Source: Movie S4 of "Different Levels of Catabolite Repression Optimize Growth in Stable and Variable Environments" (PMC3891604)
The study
The authors compare how Saccharomyces cerevisiae strains grow when the carbon source stays constant or changes. They also evolve a laboratory strain (S288c background) by repeatedly moving it between glucose and maltose media, then isolate single clones and film individual cells.

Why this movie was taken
It shows one evolved clone, Isolate 1, grown for 22 h in glucose and then transferred to maltose medium, as was done for the ancestral strain in a companion movie. Cells are held between a coverslip and an agar pad. The single panel is transmitted light (brightfield/DIC, grey) with no fluorescence; the strain carries a constitutive YeCitrine label that is not shown. Lag experiments were generally imaged every 15 min; the interval for this file is not stated. Scale bar 10 µm. A clock in hours is printed on some frames; the first frame has none, and the last supplied frame reads 0.004 hours and looks almost the same as the first, so the display order near the ends is uncertain.

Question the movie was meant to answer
After transfer to maltose, what does each cell do, when, and how much do cells differ?

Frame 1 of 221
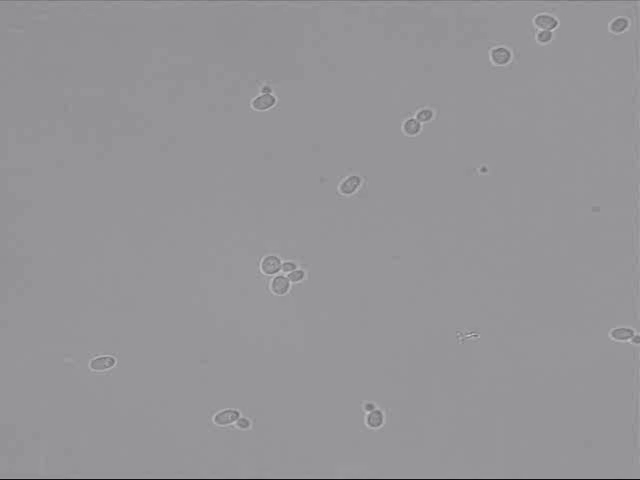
These budding yeast are facing the loss of their preferred sugar, and each must build the machinery for a new one. Growth on maltose needs a proton-coupled permease to import the sugar, a maltase to split it into two glucoses, and a MAL activator to switch on both genes. From other work, glucose represses these genes, largely through Mig1, and also triggers permease removal and dampens respiratory genes. After 22 h in glucose, cells probably hold little MAL protein, and induction is self-reinforcing: some maltose must enter before more permease is made. The gap must be bridged with reserves or respiration, so cells may differ widely in lag. The movie asks whether this evolved clone bridges it quickly and uniformly.

The cells appear to have been proliferating asynchronously until the switch: about two-thirds carry buds, ranging from tiny to nearly mother-sized, while the others are unbudded and probably in G1. They sit sparsely as singles, mother–bud pairs and one cluster of two budded cells, so each lineage can be followed. Buds record past commitment to division, not growth on maltose; a single frame cannot show whether growth has paused. With no clock printed, I take this as close to transfer only provisionally.

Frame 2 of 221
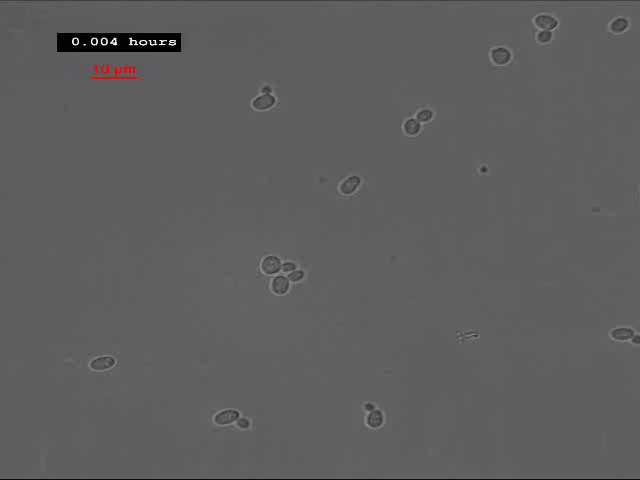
The cells have not visibly grown, budded or divided: every mother and bud keeps its size and position, and the overall darkening is an illumination or display change, not a cell response. The clock now reads 0.004 hours, about 14 seconds. That supports the provisional reading that this is the start of the record, although the clock's zero may mark the start of imaging rather than the moment of transfer.

Seconds are far too short for a bud to enlarge measurably, so the stillness says nothing yet about lag. In other work on yeast, glucose removal lowers PKA signalling and activates Snf1 within minutes, which sends Mig1 out of the nucleus; making permease and maltase takes longer. Such signalling may be under way here, but brightfield cannot show it. These bud sizes therefore serve as each lineage's baseline: later enlargement or a new bud will mark resumed or continued growth.

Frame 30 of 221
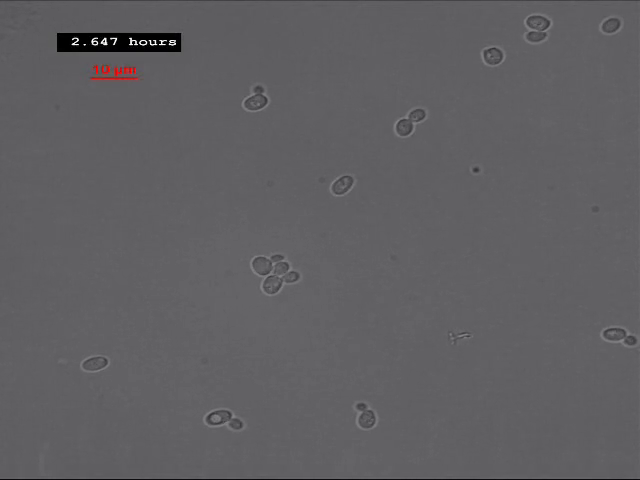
One lineage has restarted growth while most of its neighbours remain paused, so the cells already differ in lag. In the cluster, the upper mother's bud enlarges almost from the start, gaining more than half in area by 2.3 h. A new bud then appears between that mother and her first bud between 2.32 and 2.65 h, which implies a fresh cell-cycle entry; its parent is probably the mother, but the contact is ambiguous. The bud of the pair near the top edge also gains about 30%, so it is probably growing too.

Elsewhere, unbudded cells stay unbudded and most cells gain only 10–15% in area, chiefly in the first two hours. Because even idle cells do this, it is probably swelling or settling on the pad rather than growth, so cells already committed to a cycle have stalled. The early cell has probably begun taking up and splitting maltose, or had enough respiratory capacity to bridge the gap; reserves alone could perhaps finish a bud, but support a new one less easily. A large, round clearing persists in the lower-left mother from about 1.7 h, and similar ones appear in the top mother from 1.0 h and the right-edge and upper-left mothers by 2.6 h. These are probably fused vacuoles, which other work reports in starved yeast (PMC11062380).

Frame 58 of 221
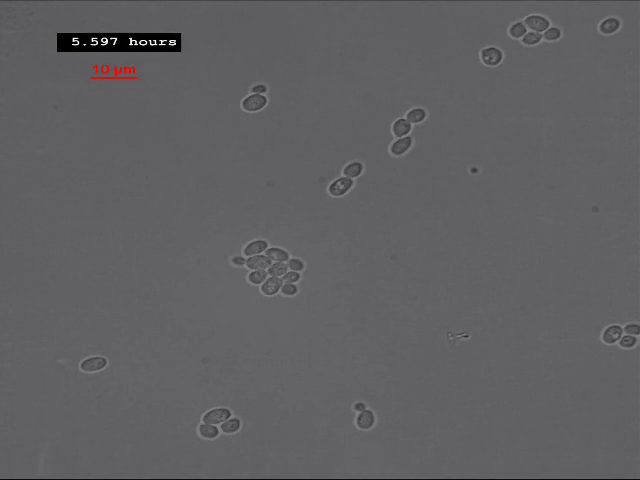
Growth has spread from one early lineage to about half of the founders, consistent with each cell crossing its own induction threshold rather than the population switching together. The middle-right pair's larger cell starts a bud by 3.30 h. The central single cell and the top pair follow by about 3.96 h, the lower-left pair by 4.29 h and the right-edge pair by 4.62 h. These buds keep enlarging, so the cells now sustain biosynthesis, probably because permease and maltase are reinforcing each other.

The early cluster doubles from five to ten bodies, buds included, showing repeated cycle entry; this makes a reserves-only explanation unlikely. The internal clearings fade before new buds form: in the top mother by 3.3 h, the right-edge mother by 3.6 h and the lower-left mother by about 4.0 h, each roughly 0.3–1 h before rebudding. This fits starvation-fused vacuoles shrinking or fragmenting as nutrition recovers. The upper-left mother keeps hers until about 5 h and has not rebudded.

Three unbudded cells and the lower-middle budded cell still do not grow, while the upper-left small bud widens only late. The laggards may be uninduced, quiescent or dead; brightfield cannot distinguish these states.

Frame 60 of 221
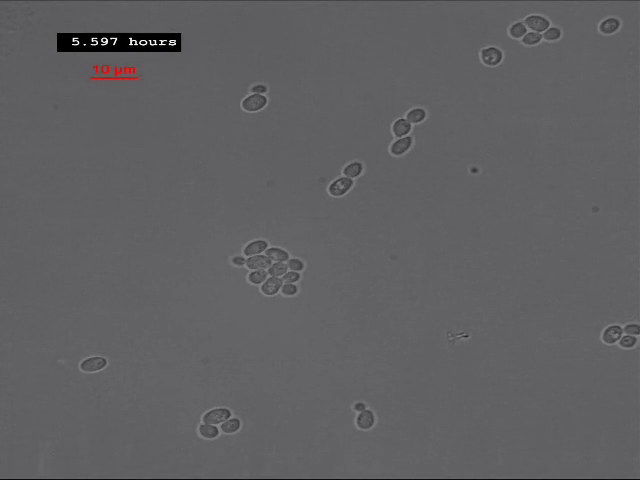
The yeast have not changed, because no biological time has passed: the clock stays at 5.597 hours and every mother, bud and internal clearing matches, so this is the same time point shown again. The stillness of the growing lineages is therefore not a new pause, and it adds nothing to the evidence that the laggards are arrested. Growth rates and lags should be read from the printed clock, not from frame counts.

The colony thus remains split at 5.6 h. The early lineage still has ten bodies, including the small bud at its outer edge, while three founders remain single and unbudded and the lower-middle cell keeps its small bud. All share one medium, so the split probably reflects differences within the cells. In other work on glucose-to-maltose shifts, leftover Mal protein explained little of the variation in lag, whereas respiratory proteins rose some 4 h before escape (PMC6211830). Uneven activation of respiration is thus a good candidate here, although the movie cannot identify it.

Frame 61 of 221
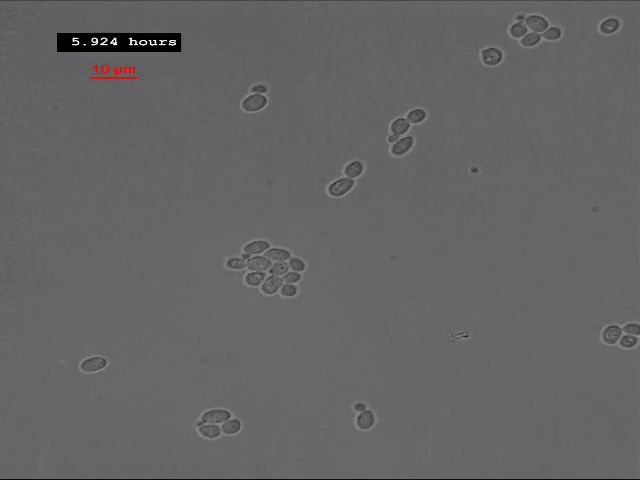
The recovered lineages are now starting further cell cycles, so the escape from lag is being sustained rather than ending with one bud. In about 20 minutes, tiny buds appear in four lineages: the top group, the middle-right group, the lower-left trio and the early cluster, which now has at least eleven bodies. Each bud sits near a contact between cells, so its parent is uncertain. The early cluster's outer bud also lengthens from roughly 3 to 4 µm, which requires steady delivery of membrane and wall material.

For the lower-left lineage, this bud comes about 1.6 h after the previous one became clear at 4.29 h. Such repeated investment probably reflects continuing maltose import and cleavage, with daughters perhaps inheriting permease and maltase.

The three unbudded founders and the lower-middle cell remain unchanged, and the upper-left bud barely changes. New buds are therefore widening the gap between lineages, although the laggards could still recover.

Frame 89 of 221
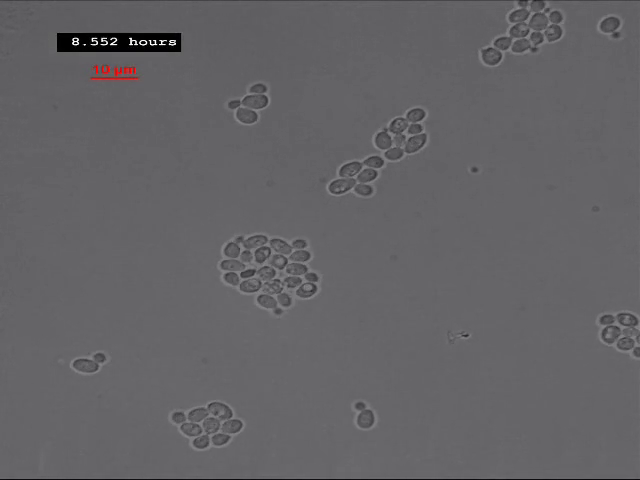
Two founders that looked arrested now commit to division, so a long lag here was a delayed start, not death. The upper-right single cell shows a bud from about 8.2 h. The left-hand single cell has one by 8.55 h, already about 2.4 µm across when first seen, so it probably began a little earlier out of view against its mother. In other work, poor nutrition holds yeast in G1 before Start, so these cells probably accumulated enough maltose-derived energy and biosynthetic capacity to pass it only now, some six hours after the earliest lineage.

The upper-left mother had also restarted: she begins a fresh bud opposite her old one by 6.25 h, after her clearing faded, enlarges it to nearly her own size, and starts another by 8.2 h. Her old bud stays small and has probably separated as an undersized daughter that must grow before budding.

The early cluster roughly doubles, from about 11 to 22 bodies in 2.6 h, so its growth is sustained. Two of its inner cells turn abruptly dark-rimmed at 7.9 h, and one soon looks normal again; crowding is probably tilting them out of the layer. The unbudded founder beside the top colony and the lower-middle budded cell remain stalled despite the same medium, which keeps cell-to-cell differences the likelier cause.

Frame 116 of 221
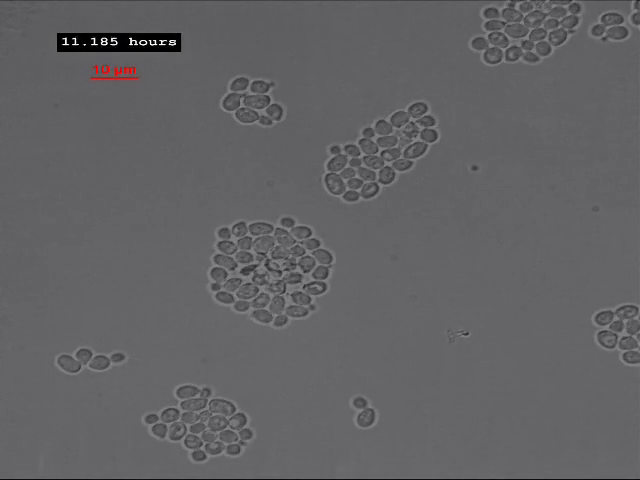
The late starters now proliferate at about the pace of the early ones, so this clone's cells differ mainly in when they escape the lag, less in how fast they grow afterwards. Over 2.6 h, the left-hand and upper-right founders each go from two bodies to four, and the left-hand group doubles in area in about 2.5 h, against about 3 h for the early cluster. In the left-hand lineage, mother and daughter both rebud by 10.5 h. The early cluster meanwhile grows from about 22 to at least 40, with crowded, overlapping cells hiding some. Once induced, cells probably reach similar MAL expression, and daughters inherit permease and maltase, sparing them another long lag.

In the upper-left group, the small daughter enlarges and bears a tiny bud, as expected if she first had to reach Start size.

The last two laggards now also escape. The founder beside the top colony pushes out a bud between 9.2 and 9.5 h, from a corner that had been pointed since the start. The lower-middle cell's bud, unchanged for about nine hours, resumes growth from about 9.5 h and gains roughly 75% in area by 11.2 h. Her cycle has thus restarted without a new bud, so she is alive and making new cell material.

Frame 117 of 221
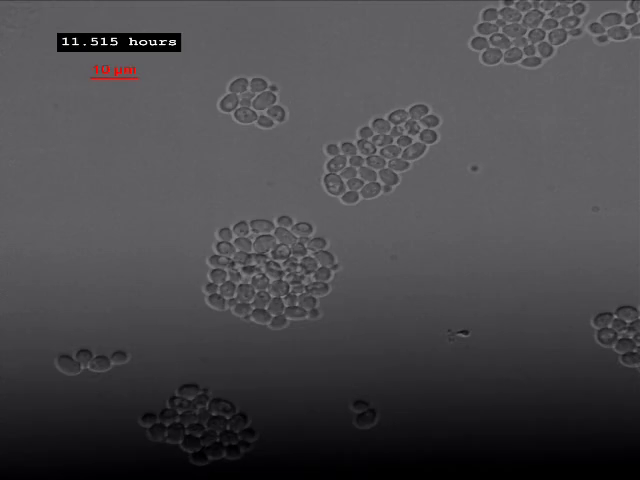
The established lineages keep converting maltose into new cell material, and recently escaped ones now grow alongside the older colonies. In 20 minutes, the outermost bud of the left-hand lineage fills out from a narrow oval to a rounder body, and the tiny bud in the upper-right founder's group enlarges. In the upper-left group, a small body widens between larger cells and appears to push its neighbours apart, probably a growing bud wedged at their contacts. Small buds also appear at the edges of the middle-right colony and the early cluster, so both are still starting cell cycles.

The lower-middle cell's bud swings from its mother's tip down against her flank. A bud still held by an intact neck would hardly pivot like this, so the pair has probably completed cytokinesis, making the bud a small daughter. The deep shading there is an illumination fault that blurs outlines, so growth of the daughter in these 20 minutes cannot be judged.

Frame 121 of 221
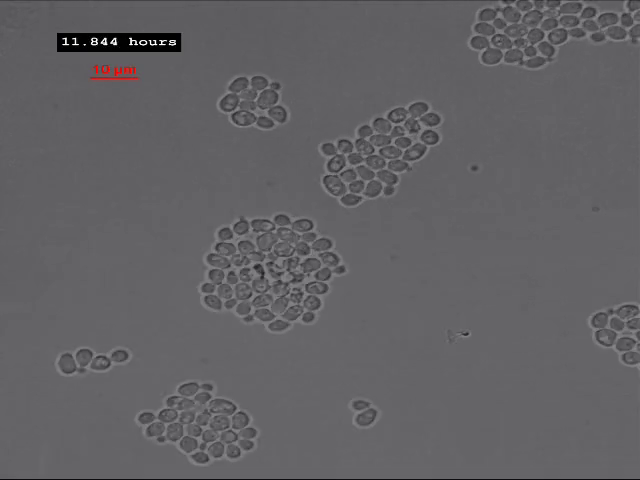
The escaped lineages keep re-entering the cell cycle with no sign of slowing, so maltose import and cleavage are probably still meeting their demand. In 20 minutes a tiny bud emerges between cells of the left-hand lineage, another lies between two right-edge cells, and existing buds enlarge on the rims of the early cluster and the middle-right colony. The left-hand lineage, among the last to escape, is thus starting another cycle, further evidence that a long lag leaves no lasting growth defect.

The top colony and the group beside it expand into contact, so lineages will become harder to separate there. At the early cluster's centre, dark, broken outlines probably mark cells squeezed out of focus by growing neighbours, though dying cells cannot be excluded.

With even illumination restored, the lower-middle pair lies side by side with intact outlines, as expected after separation. The daughter now covers about 6.6 µm², little changed from 11.2 h but nearly double her size during the long stall, so both cells are alive. Neither has yet passed Start again.

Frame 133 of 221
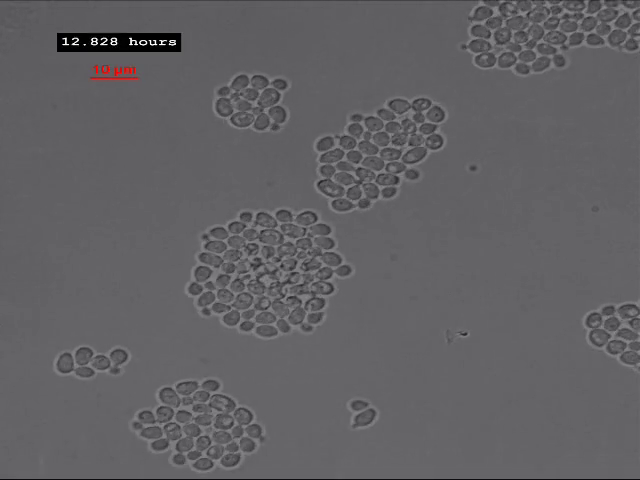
The last founder now appears to pass Start: between 12.50 and 12.83 h the lower-middle mother pushes out a small point at the pole away from her old bud, probably a new bud. If it enlarges, she has begun a new cycle about ten hours after the first lineage, and some three hours after growth resumed in her old bud. That bud, now probably a separate daughter, still enlarges slowly, from about 6.6 to 7.0 µm². In other work on yeast, small daughters must grow before Start while full-sized mothers need not, which would fit the mother budding first.

The escaped lineages keep budding. The left-hand lineage's tiny bud swells to about 4 µm long within an hour, while another emerges at its far end. A speck on the middle-right colony's rim becomes a 3 µm bud, with most of that growth done by 12.5 h. The early cluster widens by roughly a tenth, and its dark central patch disperses while broken outlines shift, which favours crowded, overlapping cells over a fixed dead one.

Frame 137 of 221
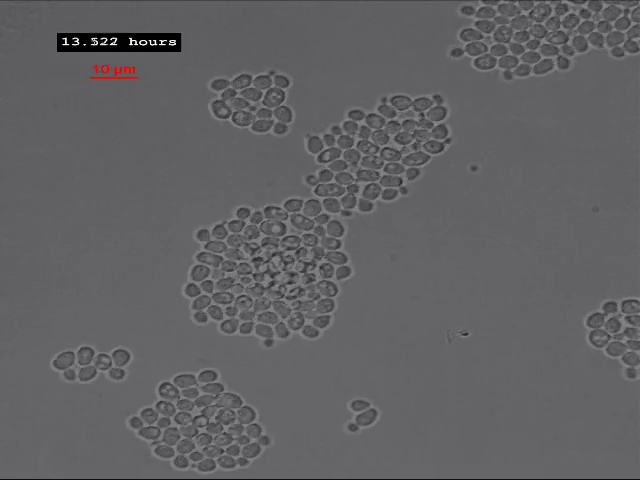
The last founder has now passed Start: the point on the lower-middle mother has become a distinct round bud just over 2 µm across by 13.52 h, which confirms the new cycle I had called tentative. All the founders I could follow have therefore resumed budding, so the long lag was a delay rather than death. Her older daughter keeps growing slowly, to nearly 8 µm² against the mother's 12, but has not budded, probably because she is still below Start size. In yeast generally, maltase acts inside the cell, so neighbours probably share little of the released glucose and each cell must induce for itself.

The left-hand lineage adds a body beneath its outermost cell, and its far-end bud swells to about 3 µm. At the colony edge, a right-edge cell's bud emerges by 13.16 h and enlarges over the next 20 minutes.

Proliferation has pushed the early cluster into contact with the middle-right colony, making lineages harder to separate there. The crowded core of the early cluster keeps its broken outlines.

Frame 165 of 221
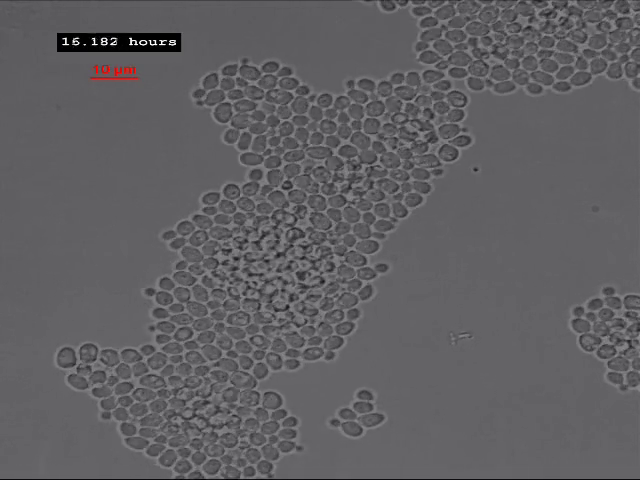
The last founder to bud now proliferates at about the pace of its predecessors: its group goes from three bodies to six in 2.66 h, doubling in area in about 2.6 h, so even the longest lag leaves little apparent growth handicap. By 14.87 h its 2 µm bud has grown to nearly full size. The older daughter buds from her outer pole at 14.5 h, on reaching about 8 µm², roughly two-thirds of her mother's area. She was therefore delayed rather than arrested, as expected if she first had to grow to Start size.

The established colonies expand until they fuse. The left-hand lineage reaches the lower-left colony, and the upper-left group meets the middle-right colony, both by about 14.2 h; the early cluster joins the lower-left colony by about 15.2 h and the top colony closes on its neighbour by about 16 h. The early cluster's disordered core widens, and similar cores develop in other large colonies. This pattern favours inner cells that keep growing and pile into a second layer beneath the coverslip, because outward pushing cannot relieve the pressure fast enough. In other work, bacterial microcolonies under agarose also leave the plane near their centre for purely mechanical reasons (PMC4208374). Local death remains possible, but rims still bud, showing no general maltose shortage.

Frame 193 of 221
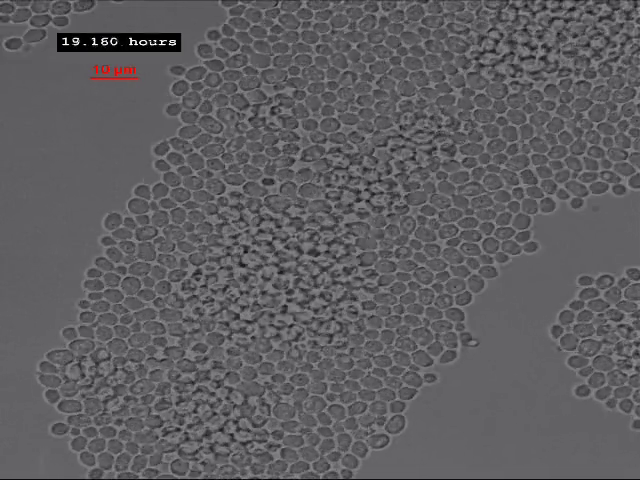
The separate lineages have become one growing tissue-like sheet, with maltose-fed division in the interior now driving its spread. Across the early cluster, the sheet widens from roughly 48 to 86 µm in 3 h. Its sides move outward by about 15 and 23 µm, more than rim cells dividing every two to three hours would probably achieve alone, so inner cells must be growing and pushing them. Closely packed cells flatten into polygons against their neighbours.

The last founder's group adds a few bodies, meets the lower-left colony by about 17.5 h and is absorbed by 18.2 h, ending the visible record of who escaped late. Another lineage spreads in from beyond the top edge.

The disordered cores enlarge and nearly join, while new ones form in the left-hand and upper-left groups. By 18.5 h the largest resolves into tightly packed, cell-sized outlines, strengthening the case for stacked cells over widespread death. Nothing suggests maltose is limiting yet.

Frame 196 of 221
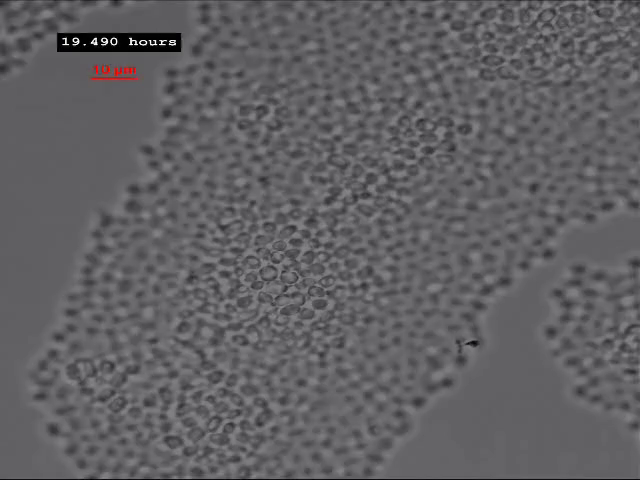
The crowded yeast colonies are now clearly growing in three dimensions: their inner cells have piled into an upper or lower layer instead of dying. The focal plane has shifted by 19.49 h, which blurs the surrounding single layer but brings smooth, intact ovals into view exactly where the disordered cores lay. The broken outlines were therefore mainly overlap seen out of focus, although intact outlines alone do not prove that every cell is alive.

The stacked cells form separate islands over the older colony interiors, including the early cluster, the left-hand group and the top colony. In the early cluster, the sharpest patch is only about 20–25 µm across, narrower than the disordered core, so the pile is probably domed and deepest at its centre. Maltose-fed division probably builds pressure there faster than the sheet can spread, forcing cells to yield into the agar.

The rims may have advanced slightly, but defocus makes edge growth and new buds over these 20 minutes unreliable.

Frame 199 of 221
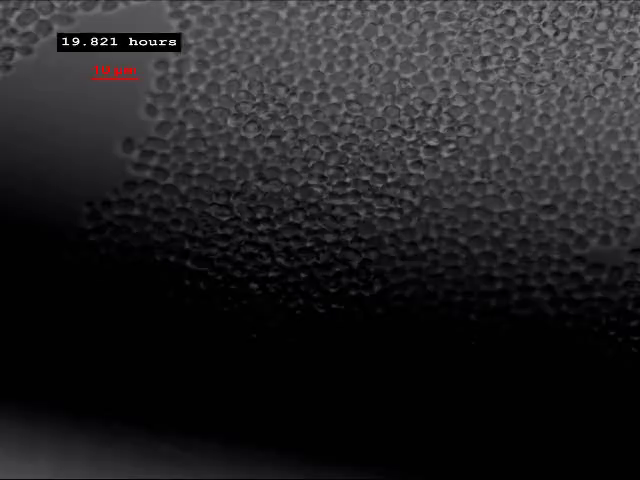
The yeast sheet keeps spreading and is now joining the right-edge colony, so maltose-fed growth still shows no visible slowing. With the single layer back in focus, cells fill the narrow channel between the main sheet and that colony, leaving only a small pocket roughly 4 µm high. The opposite margin also moves outward by about 2–4 µm in 20 minutes. That exceeds this side's earlier average of about 1.7 µm per 20 minutes, though the earlier defocus makes the exact distance uncertain. Interior division probably supplies much of this push, with rim budding adding to it.

The surrounding layer now shows intact, closely packed outlines, while the older interiors look broken again. This reversal with focus strengthens the case that those cores are stacked cells, not debris. The lower half is lost to an illumination fault, so nothing can be said about growth or survival there.

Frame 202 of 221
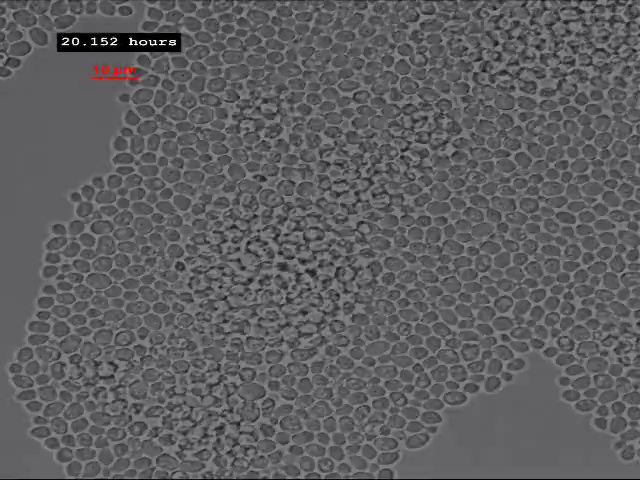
The yeast sheet keeps expanding on maltose and now closes its junction with the right-edge colony: the small pocket there has filled with packed cells, leaving a single open notch farther down. The upper-left colony is still apart, with a gap that narrows to about 3 µm at the top edge. The visible left margin advances by roughly 2–5 µm in 20 minutes, though blur in the earlier frame limits precision. That is at least the previous pace, so there is still no sign of maltose limitation.

With illumination restored, the lower half holds intact, polygonal cells with small buds along its rim, so that region was hidden, not lost. The stacked interiors now form a nearly continuous diagonal band, flanked by a flat single layer. Crowded inner cells thus probably divert some growth into depth while the outer layer still slides outward.

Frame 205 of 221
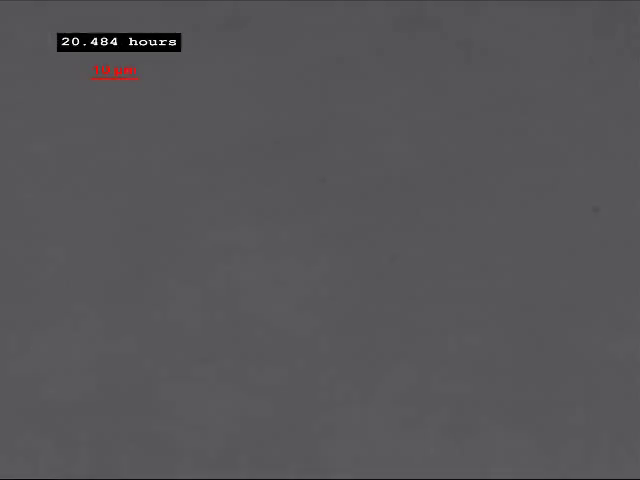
The yeast cannot be followed over these 20 minutes, because the whole sheet vanishes at 20.48 h in what is almost certainly a loss of focus, not a cell response. Lysis would not look like this: yeast walls are rigid glucan and chitin and in general outlast the cell's death as visible ghosts, whereas here every outline in the single layer, the stacked interiors and the rims goes at once, and even the margin between sheet and bare agar disappears. At most, a faint mottling remains roughly where the early cluster's pile lay, too weak to count as evidence.

The cells therefore probably keep importing and splitting maltose as before, but this time point supports neither continued growth nor arrest. A useful test will come when focus returns: at the earlier pace of 2–5 µm per 20 minutes, the roughly 3 µm gap to the upper-left colony should have narrowed or closed.

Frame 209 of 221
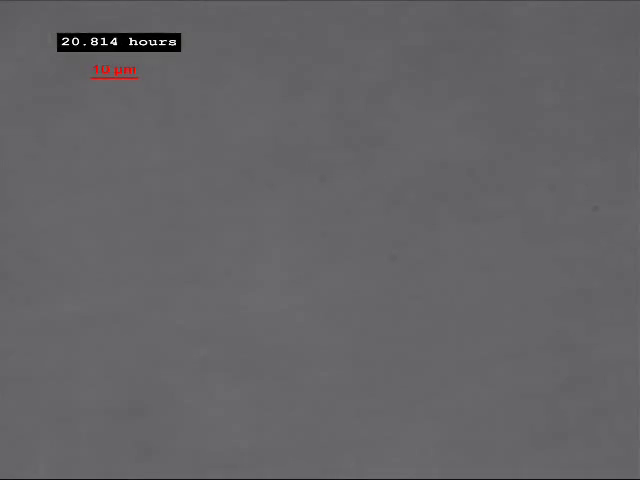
The yeast remain unobservable at 20.81 h, so growth, budding and survival cannot be judged for a second consecutive time point. No cell outline, rim or stacked interior returns. The slight overall brightening reports illumination rather than physiology, and the faint mottling I tentatively placed near the early cluster's pile no longer holds its pattern, so it should not be read as cells.

A persistent loss of focus is still the best explanation, because walled cells would leave outlines even if they had died. The sheet has probably kept importing and splitting maltose, since its margin was still advancing at 20.15 h, but that is extrapolation: crowding or falling sugar could have begun to slow it without any trace here. Whether the gap to the upper-left colony has closed stays untested. The record of when each founder escaped its lag is unaffected, because that was complete by about 13.5 h.

